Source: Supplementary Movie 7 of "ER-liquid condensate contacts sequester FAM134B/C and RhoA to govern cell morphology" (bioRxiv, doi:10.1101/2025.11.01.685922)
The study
The authors use cultured mouse pancreatic ductal adenocarcinoma (PDAC) cells to study FAM134B and FAM134C, receptors in the endoplasmic reticulum membrane, and PRKAR1A, a cAMP-binding protein. They test whether these proteins play any part in how cells respond to raised cAMP, including shape and movement.

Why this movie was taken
It is one of four scratch-wound films (wild type with DMSO; wild type, Fam134b/c double knockout and Prkar1a knockout with forskolin). By its number, this one shows Fam134b/c double-knockout cells in forskolin (40 µM, raises cAMP); no genotype or treatment is printed in the frames, so this rests on the numbering alone. A cell layer was scratched with a pipette tip and kept in low-serum medium (1% FBS). Single panel, phase contrast, 4x objective, no fluorescent marker; the cell-free scratch runs vertically between two cell sheets. One frame every 30 min, clock 00:00 to 22:30 h; filming began about 1 h after treatment. Scale bar 100 µm.

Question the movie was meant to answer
How do the cells at the two wound edges behave over time, and how does the gap change?

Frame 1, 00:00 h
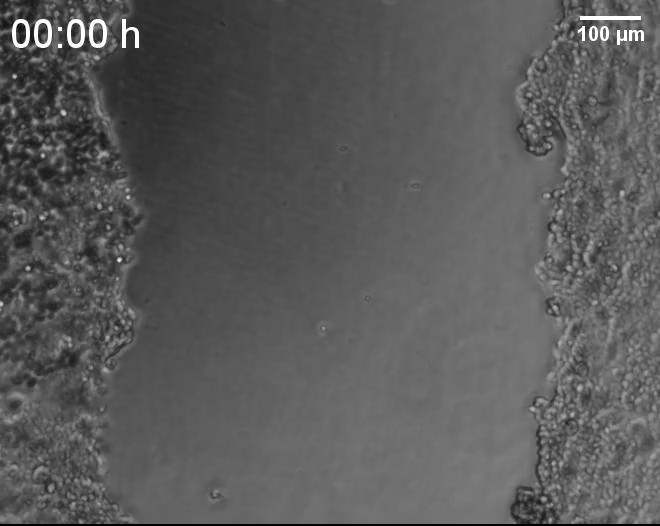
Two sheets of pancreatic cancer cells face each other across a fresh scratch. Cells freed from contact on one side normally polarise toward the open space: Rac-driven actin pushes out lamellipodia, new adhesions grip the dish, myosin pulls the rear forward, and cell-cell junctions pass the pull to followers. The 1% serum should limit the contribution of division to closure.

Forskolin switches on adenylyl cyclase. The resulting cAMP binds PKA regulatory subunits such as PRKAR1A and releases the catalytic subunits. In other PDAC lines raised cAMP restrains migration, ruffling and adhesion turnover through PKA, while EPAC favours migration (PMC3898478). FAM134B and FAM134C are known ER-phagy receptors, which deliver pieces of ER to lysosomes (PMC8447607). If the numbering is right, these cells lack both, so the film asks whether that loss alters the migratory response to cAMP.

About an hour into treatment, the cells have not visibly begun to close the wound. The gap is roughly 700 µm wide and nearly empty, with only a few isolated cells or fragments. The left margin is fairly smooth along much of its length, whereas the right is ragged and carries rounded, clumped cells, probably peeled back by the tip. No broad lamellipodia are evident, although thin ones could be missed at 4x. The cells look densely packed behind both edges.

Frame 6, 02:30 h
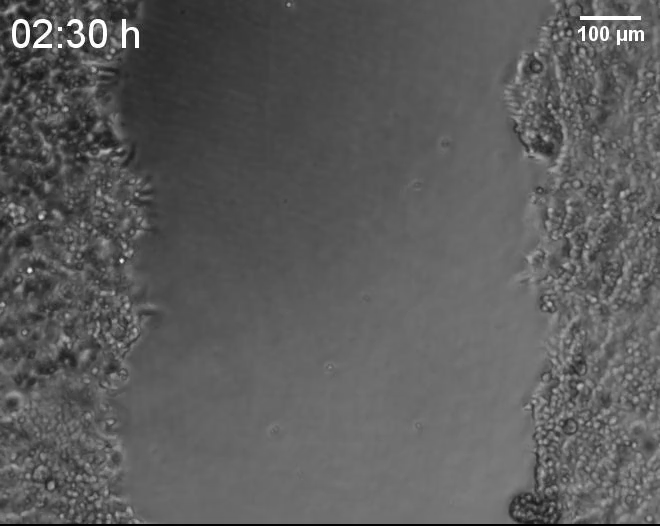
The edge cells have begun to polarise and move into the wound, after about an hour with little change. One cell on the left margin pushes out a process by 01:00 h, and from 01:30 h others along that margin extend narrow, finger-like processes nearly perpendicular to the edge; these are longer by 02:30 h. On the right, the peeled flap puts out a fringe of short protrusions, so its outer cells are probably regripping the dish, while the lowest clump stays rounded and compact.

The sheets have advanced unevenly, mostly by 10–30 µm per side, leaving the gap about 640–650 µm wide. Spreading of edge cells could account for much of this; followers show no clear streaming yet. The delay fits time needed to build protrusions and new adhesions after scraping.

The processes look slender rather than broad. PKA can restrain RhoA in other cells and favour thin extensions, but linking that to forskolin here is a guess without the companion films.

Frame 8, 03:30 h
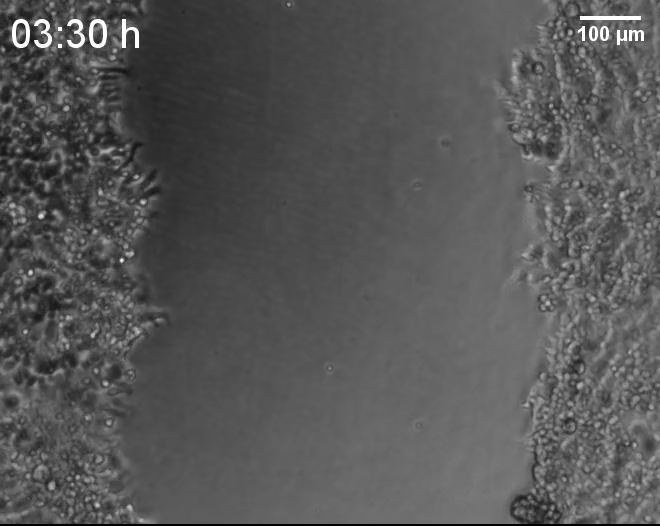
The edge cells are moving from extending processes to pulling themselves into the wound. On the left margin, the most advanced cell's slender process gains only about 15 µm in the hour, but it thickens and bends near its tip while cell material fills in behind it. This suggests the tip has gripped the dish and actomyosin contraction is drawing the body forward. Lower on the same edge, where the margin was fairly smooth, cells now send out short, slanting processes, so activation is spreading along the sheet.

On the right, the peeled flap's fringe lengthens by 10–15 µm and the flap's outline opens into separate spindly cells, supporting the idea that it is regripping. The lowest clump stays compact, perhaps because its cells still hold mainly to each other.

Advance remains patchy, and the gap is still roughly 610–660 µm wide. Followers show no obvious streaming, so closure so far comes mostly from the front rows.

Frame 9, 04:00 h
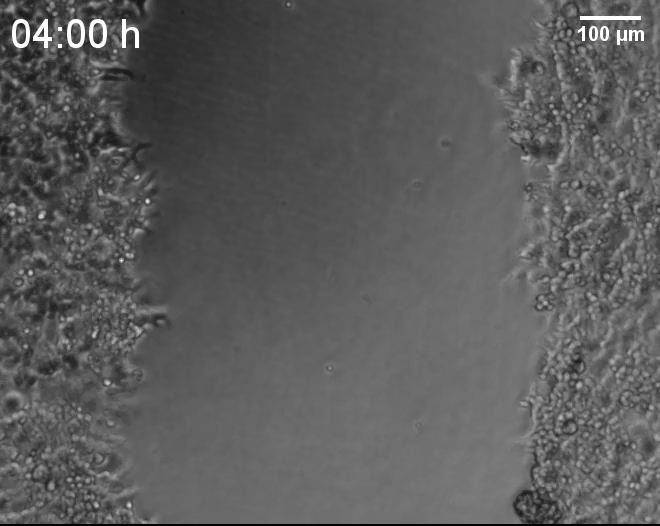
The edge cells are still remodelling their processes more than carrying the sheet forward. On the left, the most advanced cell holds its tip in place for this half hour, while a second, straight process reaches about as far right beside it. This is probably a neighbour joining it, though one cell branching would look similar. Farther up that margin, one process thickens and gains roughly 10 µm, and another now looks forked. Some slanting processes just below become shorter or fainter, so probing likely includes retraction, as expected when new adhesions fail to hold.

On the right, the peeled flap's upper corner sends a faint, thin extension into the gap, consistent with continued regripping. The lowest clump stays compact and, if anything, rounds up slightly, so its cells still favour each other over the dish.

The gap narrows little overall, and follower cells still show no clear streaming. Migration remains a patchy, front-row activity.

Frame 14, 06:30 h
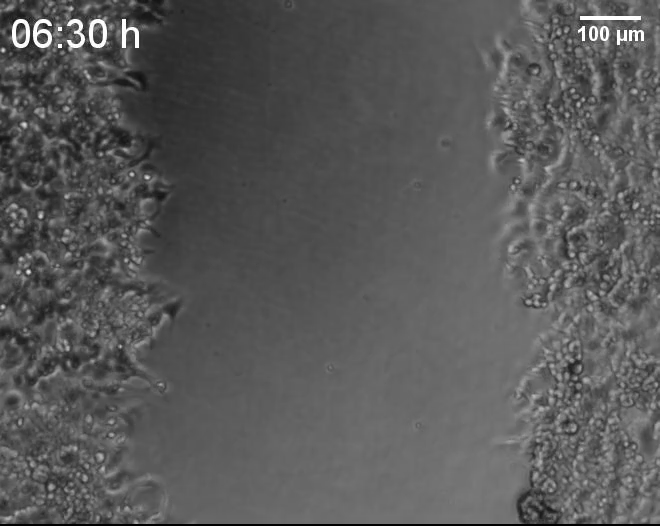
The wound edge is shifting from probing to sustained, still uneven advance. At the most advanced site on the left, the paired processes give way to one broad-based, triangular point that gains about 20 µm and turns obliquely up the wound. Cell material fills its base, so it is probably taking on a leader-like role, pulling through adhesions at its tip and junctions at its rear; whether it is one cell or two remains unresolved. Just below, another process lengthens by about 45 µm, mostly after 05:00 h. The bulb at its tip is a granular, rounded body that has sat on this margin since filming began, so it is probably a rounded cell or remnant carried outward by its neighbour, not a swelling made by the process.

Near the bottom of the left margin, a thin, rounded lamella spreads out by 06:30 h. These cells can therefore make broad protrusions, which weakens my suggestion that raised cAMP restricts them to slender ones.

On the right, the flap and the sheet below it flatten and advance roughly 20–30 µm, consistent with regripping, while the lowest clump stays compact. The gap is now about 570–650 µm, without clear streaming behind the front rows.

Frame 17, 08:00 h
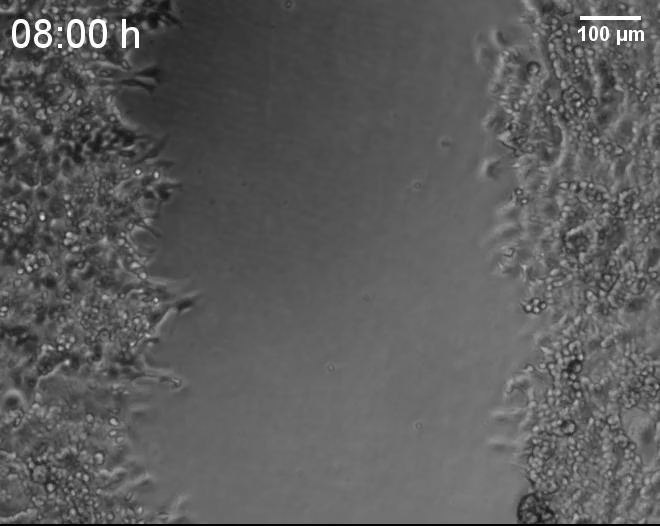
The edge cells now keep moving forward, and the row just behind them is beginning to follow. On the left, the leader-like point gains about 30 µm in 1.5 h, a steadier pace than before. Its downward side-spike is gone by 08:00 h, leaving one elongated front, as expected when a cell commits to a single protrusion and withdraws its competitors. Just above it, a neighbour extends a new slender process. The bulb-tipped process gains about 25 µm, and near the top one thick process resolves into two.

Two bright, rounded bodies close behind this edge shift roughly 10–15 µm toward the wound while clusters deeper in the sheet barely move, so pull probably reaches only the nearest rows.

The broad lamella near the bottom spreads further by 07:00 h, then gives way to narrow processes, so broad protrusion looks transient here.

On the right, processes lengthen by about 10–15 µm and new ones appear; the lowest clump stays compact. The gap is about 500–530 µm between leading tips and near 600 µm at recesses.

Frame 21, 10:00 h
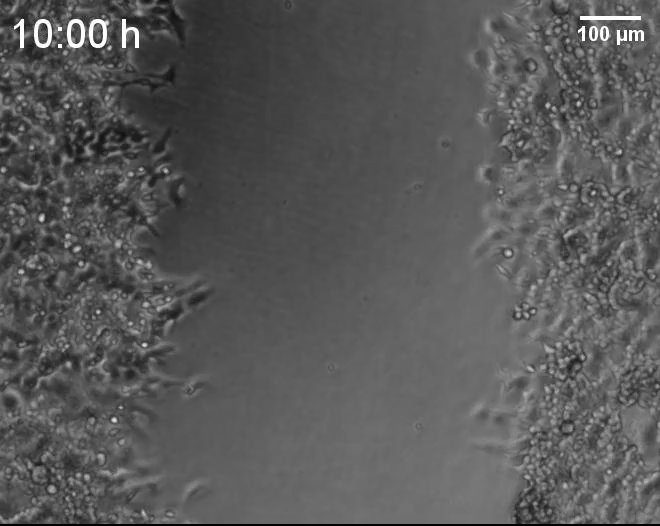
The leading cells keep advancing, and some now pull followers along with them. At the most advanced left-hand site the front cell gains only about 20 µm in two hours, slower than before. A second elongated cell has lined up behind it and another lies alongside, which suggests a small cohort coupled by junctions or sharing a path. Lower down, the rounded body at the process tip moves about 25 µm. Small extensions now reach past it and the stalk behind it thins, so a living cell is probably working its way out beside it. Near the top, another front splays out, while a cell below it turns along the edge and broadens.

Bright bodies near the left edge move about 10 µm as one deeper in the sheet stays put, so recruitment remains shallow.

On the right, processes in the lower half advance roughly 25–30 µm, but the upper flap moves less. The lowest clump loses its tight outline, so its cells may finally be loosening. The gap is now about 480–570 µm.

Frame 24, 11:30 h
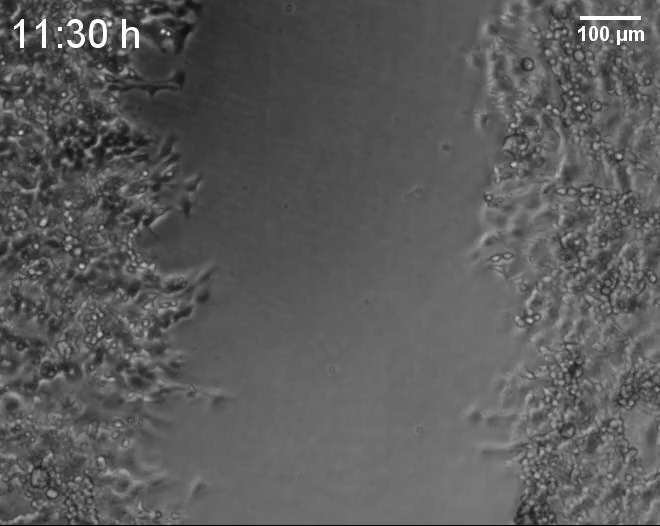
The left sheet's leading role is passing between neighbouring cells while its front keeps advancing unevenly. The former front cell stalls and becomes more compact, and the slender cell just above it gains roughly 25 µm and reaches past it, so the leader-like state seems temporary. Farther up, the cell lying along the edge sends a process into the gap, while the slanting process below lengthens briefly, then withdraws.

Lower down, the carried rounded body barely moves, while an elongated, body-like thickening appears about 40 µm ahead of it. A cell has probably slipped past the rounded body and is now leading this track, still joined to it.

On the right, a bright, rounded edge cell becomes a doublet by 10:30 h and stays paired, probably a division; 1% serum need not stop proliferation. That margin gains little, and the lowest clump is still compact. Opposing tips are now about 400 µm apart at the closest, but recesses remain 500–570 µm wide.

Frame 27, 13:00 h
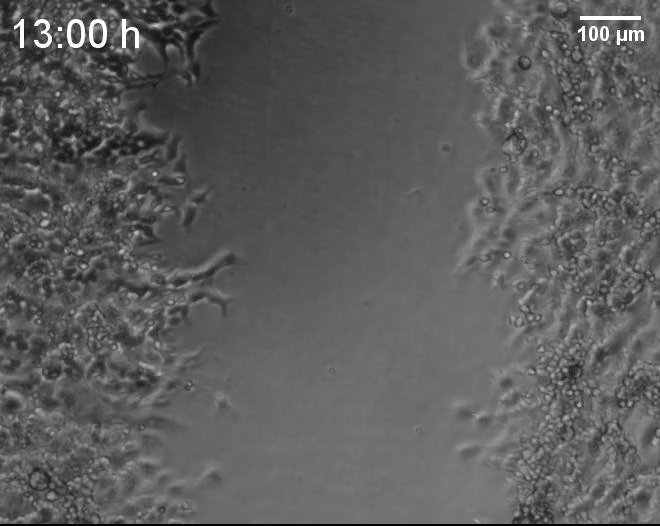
The left-hand leaders advance in a burst and then pause to consolidate. The current front cell gains roughly 25 µm by 12:00 h but only about 10 µm in the next hour, as its shaft thickens back toward the follower. This pattern suggests protrusion followed by gripping and traction. The former front cell re-extends about 30 µm and ends in a pronged tip, so the stall I described was reversible.

Lower down, the thickening ahead of the bulb becomes a star-shaped body with short radiating processes. It is probably a separate cell, joined to the bulb by only a thin strand, and it hardly advances. Weak coupling to the sheet may leave it without a firm direction.

On the right, the bright doublet separates to about 35 µm. The partner nearer the gap dims and flattens while the other stays bright and round, so if these are daughters they are respreading unevenly. Two lower processes advance 25–30 µm and acquire rounded, body-like fronts, suggesting whole cells are moving outward. The lowest clump stays compact. The closest tips are now about 360 µm apart, but recesses remain roughly 500–550 µm wide.

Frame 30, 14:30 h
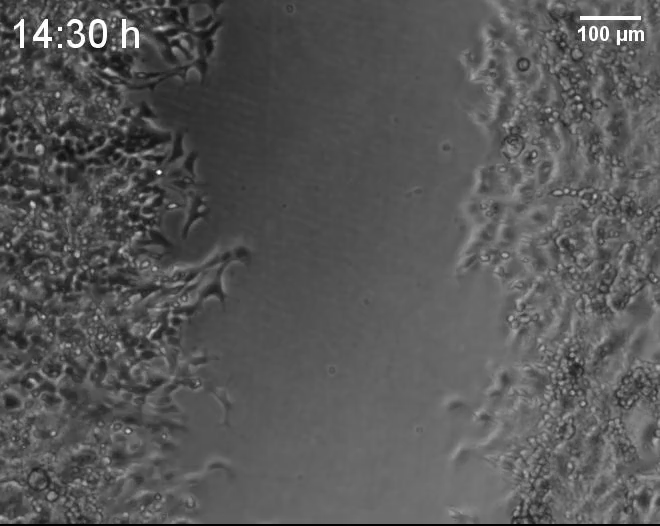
The left-hand leader and the former leader below it now advance as a mechanically joined pair. From 13:30 h a concave border spans from the leader's shaft to its neighbour, and such taut-looking curves usually mean contractile actin held between adhesions, though that is inferred here. The lower cell withdraws its forward prongs and thickens into a triangular body by 14:30 h, while the leader gains about 25 µm, so the pair may be concentrating protrusion at one front.

The star-shaped cell stops probing in all directions and elongates, but mostly parallel to the wound, so it has found an axis without advancing. The bulb behind it moves about 10–15 µm closer.

Near the bottom, facing cells from both sheets each advance roughly 15–20 µm, and a new process enters the gap at the lowest right margin. The flap above hardly moves and the clump stays compact. The closest tips are about 340–350 µm apart, with recesses near 530 µm, so closure still depends on scattered fronts.

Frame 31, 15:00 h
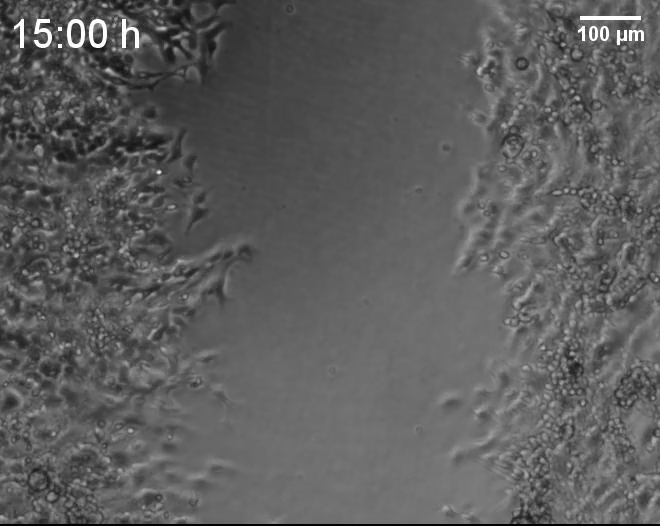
The most advanced left-hand group keeps its short-chain form. Its leader's body gains only about 5 µm, with the tip reaching slightly farther, and the joined cell below it shifts forward by about as much while the concave border between them persists. That favours a stable mechanical link over a chance overlap. Separate dark bodies lie in single file along the leader's shaft, so followers probably use the same path.

The star-shaped cell reorients. Its body shifts slightly back toward the sheet, the process running along the wound thins, and a fine new one reaches into the gap. I was wrong to say it had found an axis: it is still choosing among competing protrusions, though a slight focus change may exaggerate the thinning.

On the lower right, the leading cells advance roughly 10–15 µm, while the upper flap barely moves. The closest tips are now about 325–335 µm apart, but the deep recesses stay near 530 µm, so closure still depends on scattered fronts.

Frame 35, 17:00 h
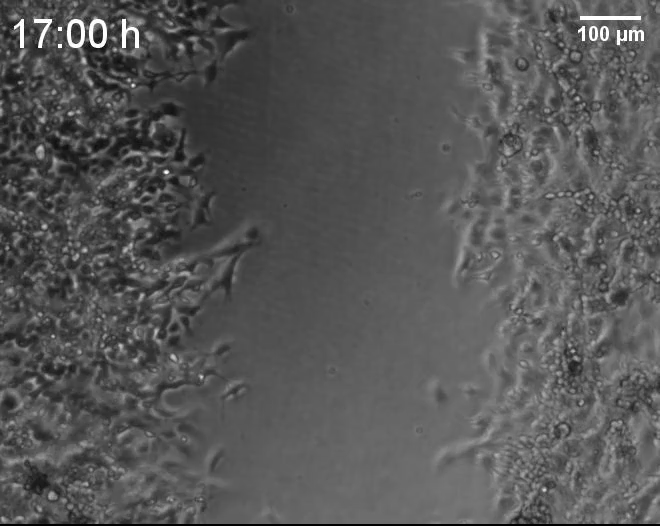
The wound edge is still advancing, and the new ground now comes mainly from cells other than the established left-hand leader. That leader moves only about 10 µm across the gap but roughly 30 µm up the wound. Its shaft becomes thin and smooth while the concave border to its joined neighbour persists, so the pair is probably under tension and the leader may be outrunning its followers.

At the top left, a front cell broadens into a triangular protrusion and gains about 40 µm. The star-shaped cell has settled, for now, on one direction: it shortens into a spindle pointing into the gap and moves about 25 µm, leaving a faint process along the wound. Elongated cells behind the bulb form a darker strand, perhaps a new follower path.

On the right, the upper flap sends out thin processes again, and lower cells advance about 15–25 µm. The closest fronts are now near 300 µm apart, with recesses around 480–510 µm.

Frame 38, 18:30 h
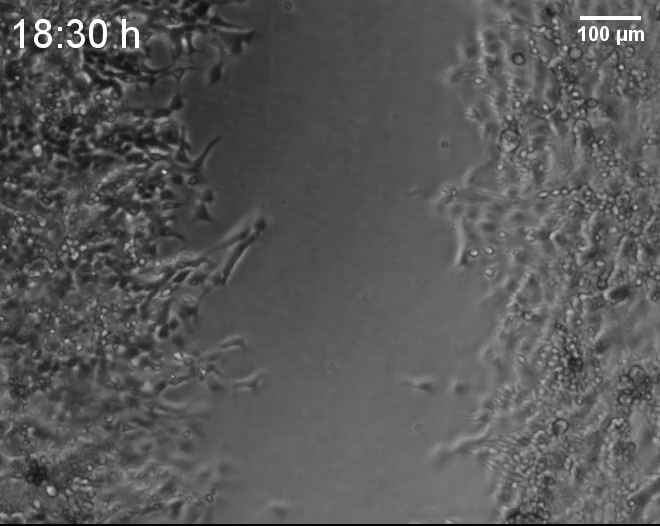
Cells only loosely tied to the sheets now set the pace, and two of them approach each other head-on. The star-shaped cell on the left briefly regrows several prongs at 17:30 h, but by 18:30 h it is a spindle pointing across the wound, its front about 25 µm further on, and a second cell has left the strand behind it. Opposite, a separate cell moves roughly 20–25 µm and stretches a thin process ahead, also with a second cell behind it. The opposing tips are now about 230 µm apart, against nearly 300 µm before. Without neighbours to haul, such cells may simply polarise more freely.

The left-hand leader takes a more direct course than before, gaining about 15 µm across the gap and 10 µm up the wound. Its partner draws in its lower end and swings nearly parallel, probably through contraction along their shared axis. Above them, an edge cell extends a slender process about 40 µm.

On the right, thin, straight cells line up behind an advancing mid-edge front, suggesting traction on followers. Deep recesses remain near 470 µm.

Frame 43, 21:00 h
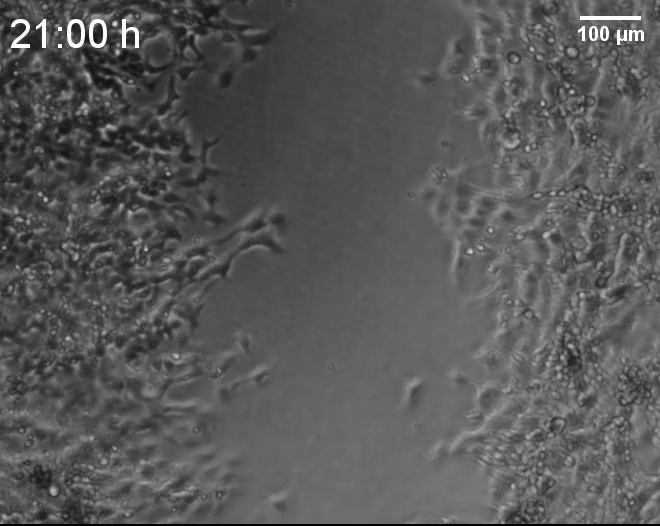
The coupled leaders on the left now head mainly across the wound, while the loosely attached cells that had been setting the pace lose their head-on course. By 20:00 h the leader's partner has bent away from its parallel position and pushed out its own front. The pair now ends in two blunt fronts about 30 µm farther into the gap, with a smooth concave border beneath the partner, so it is probably pulling on adhesions at both ends. Sharing the front may steady direction better than a single tip.

The isolated right-hand cell lengthens its leading process until about 19:30 h, withdraws it by 20:00 h, then elongates more along the wound, yet its body still drifts about 18 µm outward. Its protrusions therefore turn more than its path does. The star-shaped cell stalls after 19:30 h, gaining only about 10–15 µm overall. Thin strands join it to the second cell behind it at 19:00 h and again by 21:00 h, so it is not fully free, and that tether may hold it back.

Cells in the upper parts of both edges advance roughly 35–40 µm, and more bodies crowd behind the mid-right front. The deepest recesses remain near 470 µm.

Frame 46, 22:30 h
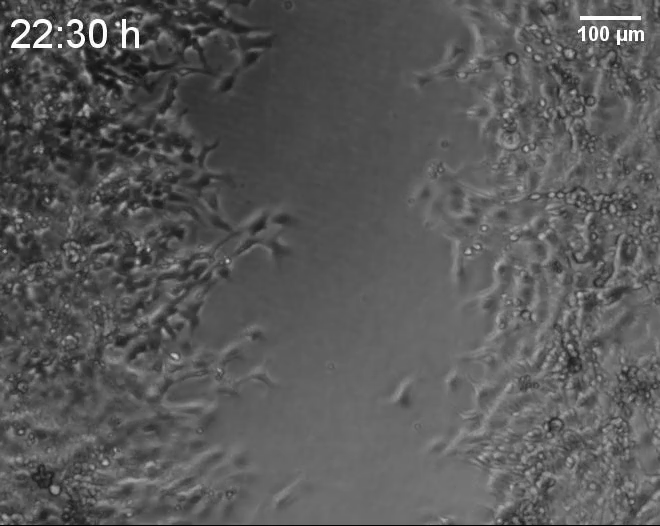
The left-hand leaders are drawing in a second line of followers as the film ends with the wound still open. An edge cell above their shaft lengthens down toward it and appears to touch it by 22:30 h, with elongated cells aligned behind. Two paths therefore converge on this front, perhaps guided by traction, though following free edges could look the same. The upper leader's tip gains about 15–20 µm, its partner only 5–10 µm.

The loosely attached cells behave differently from each other. The star-shaped cell, still joined to the cell behind it by a thin strand, curls along the wound without advancing, while the isolated right-hand cell moves another 15–20 µm outward and redirects a process across the gap. Near the bottom, a compact left-hand cell stretches into a spindle.

The closest tips are about 180–190 µm apart, but deep recesses remain near 450–470 µm. These cells can migrate under the inferred forskolin treatment; whether FAM134B/C loss changes that needs the companion films.

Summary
Wounding frees one side of each edge cell. In migrating sheets generally, such cells polarise, protrude, grip and pull, and junctions pass traction to followers. After a lag of about 1 h, edge cells sent out slender processes (01:00–02:30 h), then drew their bodies forward. Advance was sustained but uneven from about 06:30 h, with brief broad lamellae at one site. Nearby rows followed by 08:00–10:00 h, but cells more than about 100–150 µm behind the original left edge barely moved even at the end.

The leading role changed hands around 11:30 h. From 13:30 h, two left-hand leaders seemed mechanically coupled, and a second line of followers joined them by 22:30 h. A few other cells moved out alone or on thin strands, turning their protrusions repeatedly. One probable division (10:00–13:00 h) suggests proliferation contributed a little, but most visible advance came from spreading and migration. cAMP, PKA and ER-phagy are not visible here, so any role for them, including through FAM134B/C loss, remains inference.

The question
The movie answers the descriptive question clearly. Both edges advance through scattered leaders, short chains and a few isolated cells, and the wound stays open. The mean gap falls from about 690 µm (00:00 h) to 350 µm (22:30 h), so about half closes. At the end the closest tips are 180–190 µm apart and deep recesses 450–470 µm. The 06:30, 11:30, 17:00 and 22:30 h frames show this best.

It answers the study's question only with its companions. The legends list Movie S7 as ΔFam134b/c cells in forskolin. Measured the same way, about 30% of the gap closes in wild type with forskolin, 40–45% in wild type with DMSO, 35–40% in ΔPrkar1a with forskolin, and 45–50% here. Raised cAMP is known to restrain PDAC migration through PKA (PMC3898478), so the films fit the idea that cells lacking FAM134B/C escape some of that restraint. But this is one film per condition, with different scratch shapes and debris, and no DMSO-treated knockout, so faster migration without forskolin is not excluded.

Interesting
1. The left-hand leaders share a smooth concave border from 13:30 h and keep advancing together. This could be a contractile actin cable linking a leader pair. Smooth concave edges also line one sheet of the wild-type DMSO film, so they are not special to the knockout. Confidence is moderate for coupling, low for the cable. Imaging actin, phospho-myosin and E-cadherin, then laser-cutting the border, would test it.

2. Loosely attached cells turn their protrusions often, yet travel as far across the gap as the coupled leader: from 15:00 to 22:30 h the isolated right-hand cell gains about 75 µm, and the star-shaped cell and the leader about 65 µm each. The isolated cell moves steadily, whereas the star-shaped cell, joined to a follower by thin strands, stalls after 19:30 h. Neighbours may thus steady protrusions without speeding travel. Confidence is low because few cells are involved. Tracking many cells of each kind, and weakening junctions with E-cadherin-blocking antibody, would test it.

3. The left edge advances about 190 µm and the right about 130–150 µm. The right edge was peeled, and its lowest clump stayed compact for hours as neighbouring cells moved beyond it, so lost adhesion may delay migration. However, in the wild-type DMSO film the edge with peeled clumps advances farther than the smooth one, so peeling is not a sufficient explanation. The asymmetry is fairly certain, its cause uncertain, and it could confound genotype comparisons. Barrier-insert gaps without scraping, with paxillin imaging of adhesions, would separate damage from intrinsic motility.

